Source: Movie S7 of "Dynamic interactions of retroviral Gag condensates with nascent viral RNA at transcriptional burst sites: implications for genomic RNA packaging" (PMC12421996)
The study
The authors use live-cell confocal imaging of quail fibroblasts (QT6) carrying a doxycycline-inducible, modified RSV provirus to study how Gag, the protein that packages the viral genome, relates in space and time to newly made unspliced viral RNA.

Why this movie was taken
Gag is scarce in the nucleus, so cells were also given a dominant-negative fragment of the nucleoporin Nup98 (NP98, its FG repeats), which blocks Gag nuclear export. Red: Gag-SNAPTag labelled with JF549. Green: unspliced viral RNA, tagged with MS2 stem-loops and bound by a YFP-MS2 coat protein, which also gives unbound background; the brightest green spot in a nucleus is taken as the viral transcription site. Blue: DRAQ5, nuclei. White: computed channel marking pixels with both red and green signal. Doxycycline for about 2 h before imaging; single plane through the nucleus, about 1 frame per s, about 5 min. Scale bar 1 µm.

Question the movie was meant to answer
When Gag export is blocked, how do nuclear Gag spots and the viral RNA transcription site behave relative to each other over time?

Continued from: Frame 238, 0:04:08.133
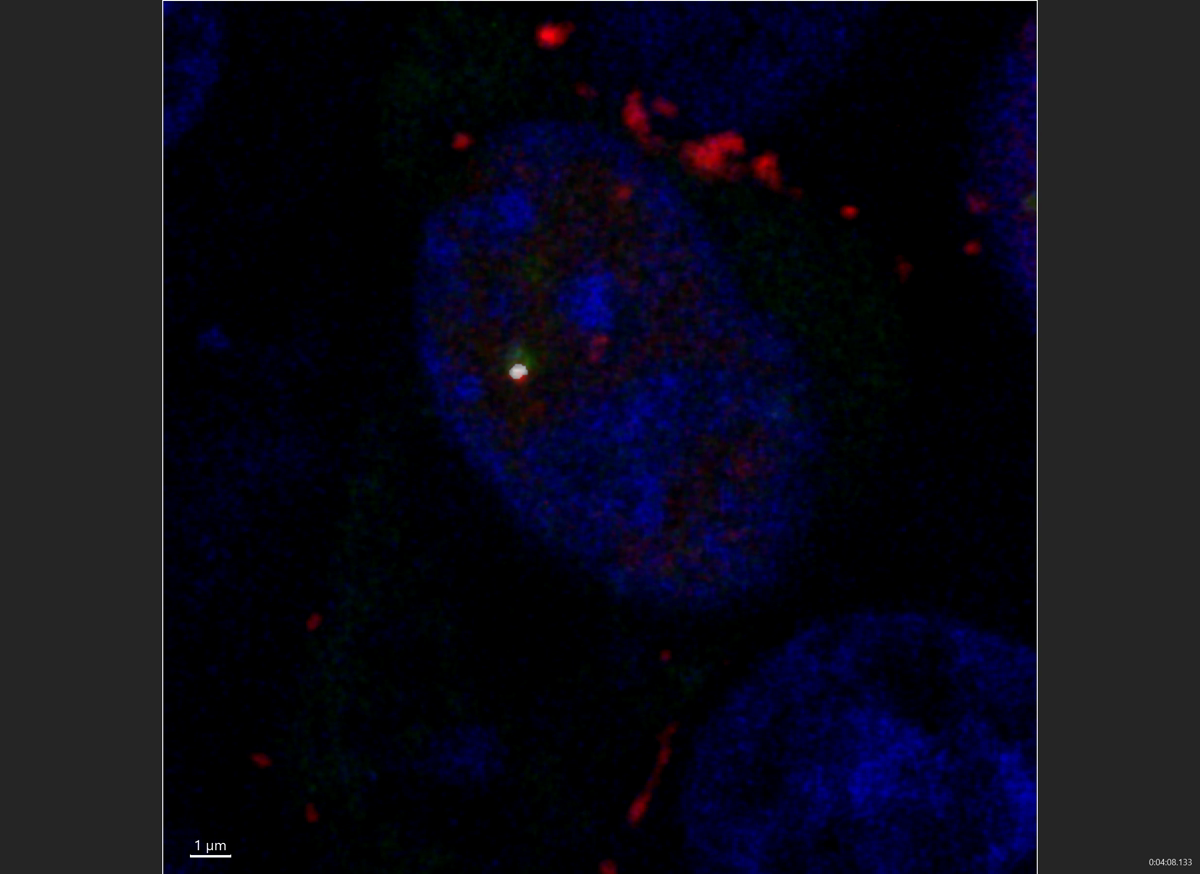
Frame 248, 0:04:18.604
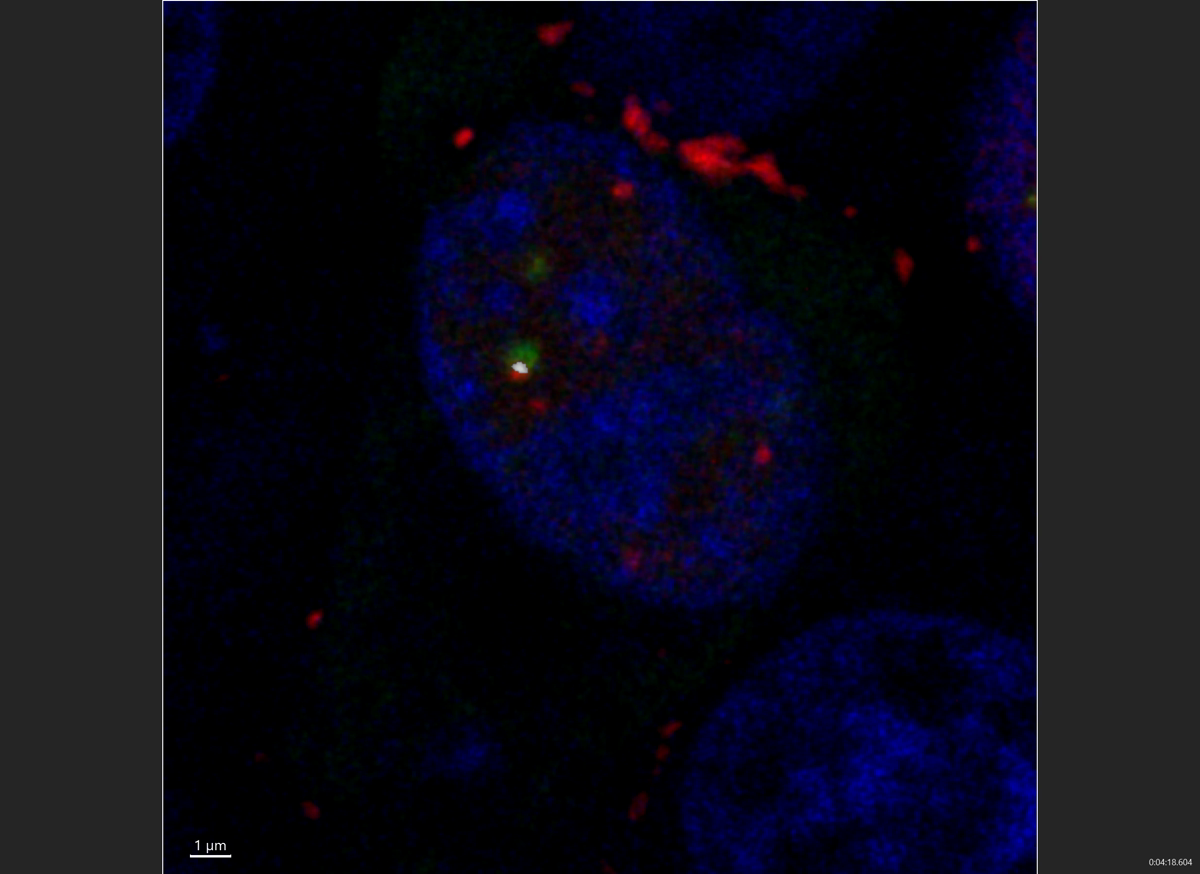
Gag keeps its place at the edge of the transcription site and shows how quickly the contact can flex. The overlap is about 0.3-0.4 µm across until 4:15, shrinks to a sliver about a second later, and is a clear patch again by 4:18. The RNA stays visible at the sliver, and Gag remains a compact body just outside it. Rocking by 0.1-0.2 µm within a second or two is compatible with a short flexible tether or local chromatin motion, and does not require Gag to unbind and be recruited again. Axial jitter could contribute.

The main and nearby RNA foci brighten together by 4:13, supporting the view that their weakness at 4:08 was focal rather than reduced transcription. Gag foci sharpen at about the same time in the far half, near the nuclear edge and 1.2-1.4 µm from the site. The far-half focus therefore probably moved back into the plane instead of reassembling, so visible lifetimes noted earlier are poor measures of Gag cluster stability. None of these foci joins RNA.

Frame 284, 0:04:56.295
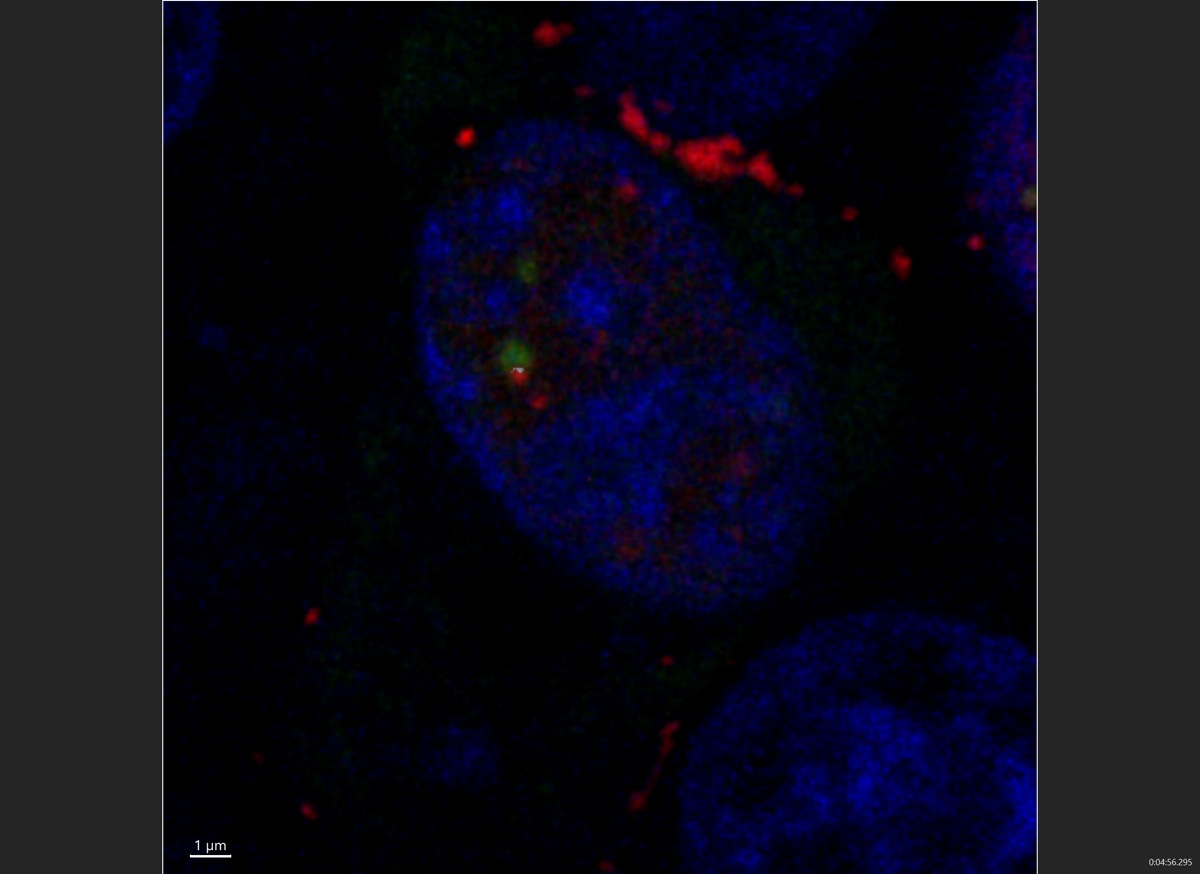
Gag keeps its place at the transcription site, again alternating between deep and marginal contact without a complete lapse. The overlap thins at 4:20, fills to a round patch of about 0.45 µm at 4:37, shrinks to a sliver at 4:43, refills at 4:50 and is a sliver at 4:56, when Gag sits just outside the same edge of a still-visible RNA focus. The Gag focus 1.2 µm away is clearer during the slivers at 4:43 and 4:56 than during the two fuller overlaps, but over the recording this link is weak, so slight axial movement probably contributes without explaining the whole alternation.

The far-half Gag focus drifts about 0.4 µm inward and looks diffuse at 4:56, and neither weak RNA focus gains overlap.

With export blocked, Gag has therefore overlapped the main RNA focus since 0:22 with only seconds-long lapses. This places Gag where it could select genomes as they are transcribed. Retention by chromatin or other proteins remains possible: export-defective Gag foci in other cells also look tethered and partly coincide with splicing factors [PMC4562304]. Packaging is not shown.

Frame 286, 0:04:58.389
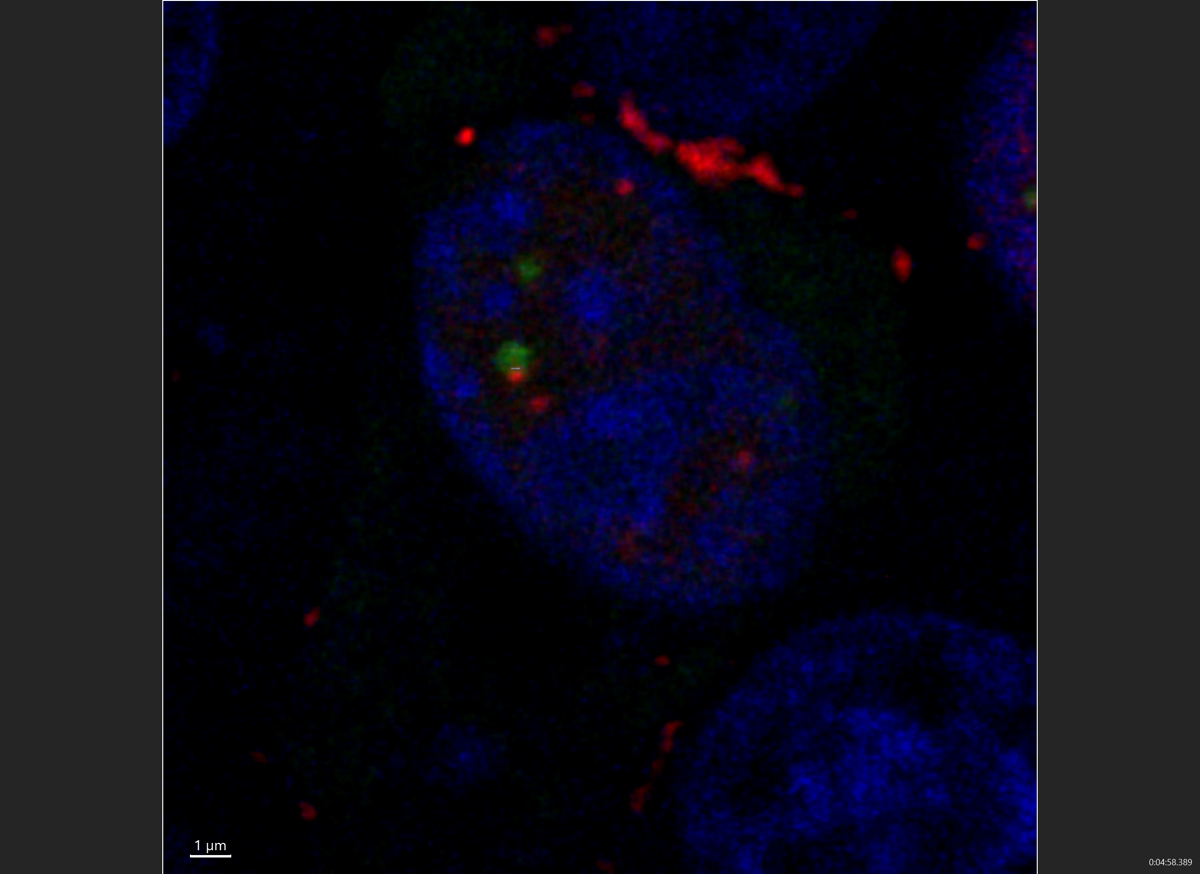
Gag stays at the edge of the transcription site, and its contact with the RNA flexes once more within two seconds. The overlap widens slightly at 4:57, then thins by 4:58 to a line about 0.3 µm long, with Gag a compact focus just outside the same edge. The RNA focus is brighter at 4:58 than at 4:56, so RNA dimming does not explain the thin overlap. Two adjacent bodies jostling on a short tether or on shared chromatin probably do, with axial jitter contributing.

The weak RNA foci also brighten together, which points to focus rather than a burst of transcription. The far-half Gag focus is compact again by 4:57, so its diffuse look a second earlier was probably focal. It and the Gag focus 1.2 µm from the site still do not join any RNA. The conclusion holds: one Gag cluster is retained beside the presumed site of viral transcription, without showing direct binding.

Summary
This quail fibroblast carries an RSV provirus while the NP98 fragment blocks Gag export, leaving Gag diffuse in the nucleoplasm and in several nuclear foci. Unspliced RNA gathers in one bright focus, the presumed transcription site, where nascent transcripts probably concentrate. A compact Gag focus touches its edge at 0:02-0:05, fades from view, and returns at about 0:17. From 0:22 to 4:58 thresholded overlap is present in roughly 95% of frames. The contact is flexible: the Gag and RNA centres are as little as 0.15-0.2 µm apart at about 1:02-1:14, overlap broadly at 2:00-2:10, and separate to 0.5-0.6 µm in lapses. Early contact is nearly unbroken, with one second-long lapse at 1:52. From 2:58 lapses become frequent (2:58-3:01, 3:08-3:10, briefly at 3:19, 3:26 and 3:42), and the longest lasts most of 6 s from 3:49. Gag always returns to the same side within seconds. The RNA focus persists throughout; its overall dimming is close to that of the diffuse coat protein, so bleaching and focus can explain most of it. A short tether or shared chromatin environment fits best. Two weaker RNA foci never gain overlap.

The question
In this cell, one Gag focus stays beside or partly within the transcription site for about 4.5 minutes, rocking in and out and sliding along one side instead of visiting once. Frames at 1:45, 2:52 and 4:18 show the contact; 0:00 shows the state before it, and 2:59 and 3:49 show lapses. Other Gag foci stay separate.

The movie answers the question partly. The prolonged association is clear, but the site hardly moves within the nucleus, and the small movements of Gag and RNA are not coordinated, so travel as one complex is not shown. One plane and a threshold cannot distinguish binding from close proximity, and axial movement may contribute to the flicker. One cell cannot show what the export block changed. In a companion movie whose title names no block, Gag and RNA foci also overlap, part and re-overlap over minutes, so this rocking may not depend on NP98. Genome packaging is not shown.

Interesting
1. Gag keeps to one side of the RNA focus, nearly always within an arc of about 80°, and is still marginal at 4:58. It may recognise released RNA or a neighbouring nuclear body instead of the gene itself; export-defective RSV Gag foci appear tethered and partly coincide with splicing factors in other work [PMC4562304]. The one-sidedness is clear in this plane; the cause is a guess. Fast 3D imaging with a DNA-tagged provirus, a splicing-factor marker and a nucleocapsid mutant would test it.

2. Gag contact is selective. The weak RNA foci gain none, and a Gag focus 1.2-1.4 µm from the main site never joins it. Contact may require enough nascent RNA, or a suitable local environment. I am moderately sure of the selectivity, but dim RNA may miss the threshold. Tunable transcription and intron or DNA labelling could separate these.

3. Gag foci appear to differ in mobility. One in the far half moves about 1 µm inward between 2:45 and 4:55 and typically shifts 0.4-0.5 µm in 20 s, against 0.1-0.2 µm for those at and near the transcription site. RNA or chromatin may anchor the latter. Confidence is moderate, because the far focus fades at times and its identity before about 2:15 is uncertain. 3D tracking, with and without transcription inhibition, would help.

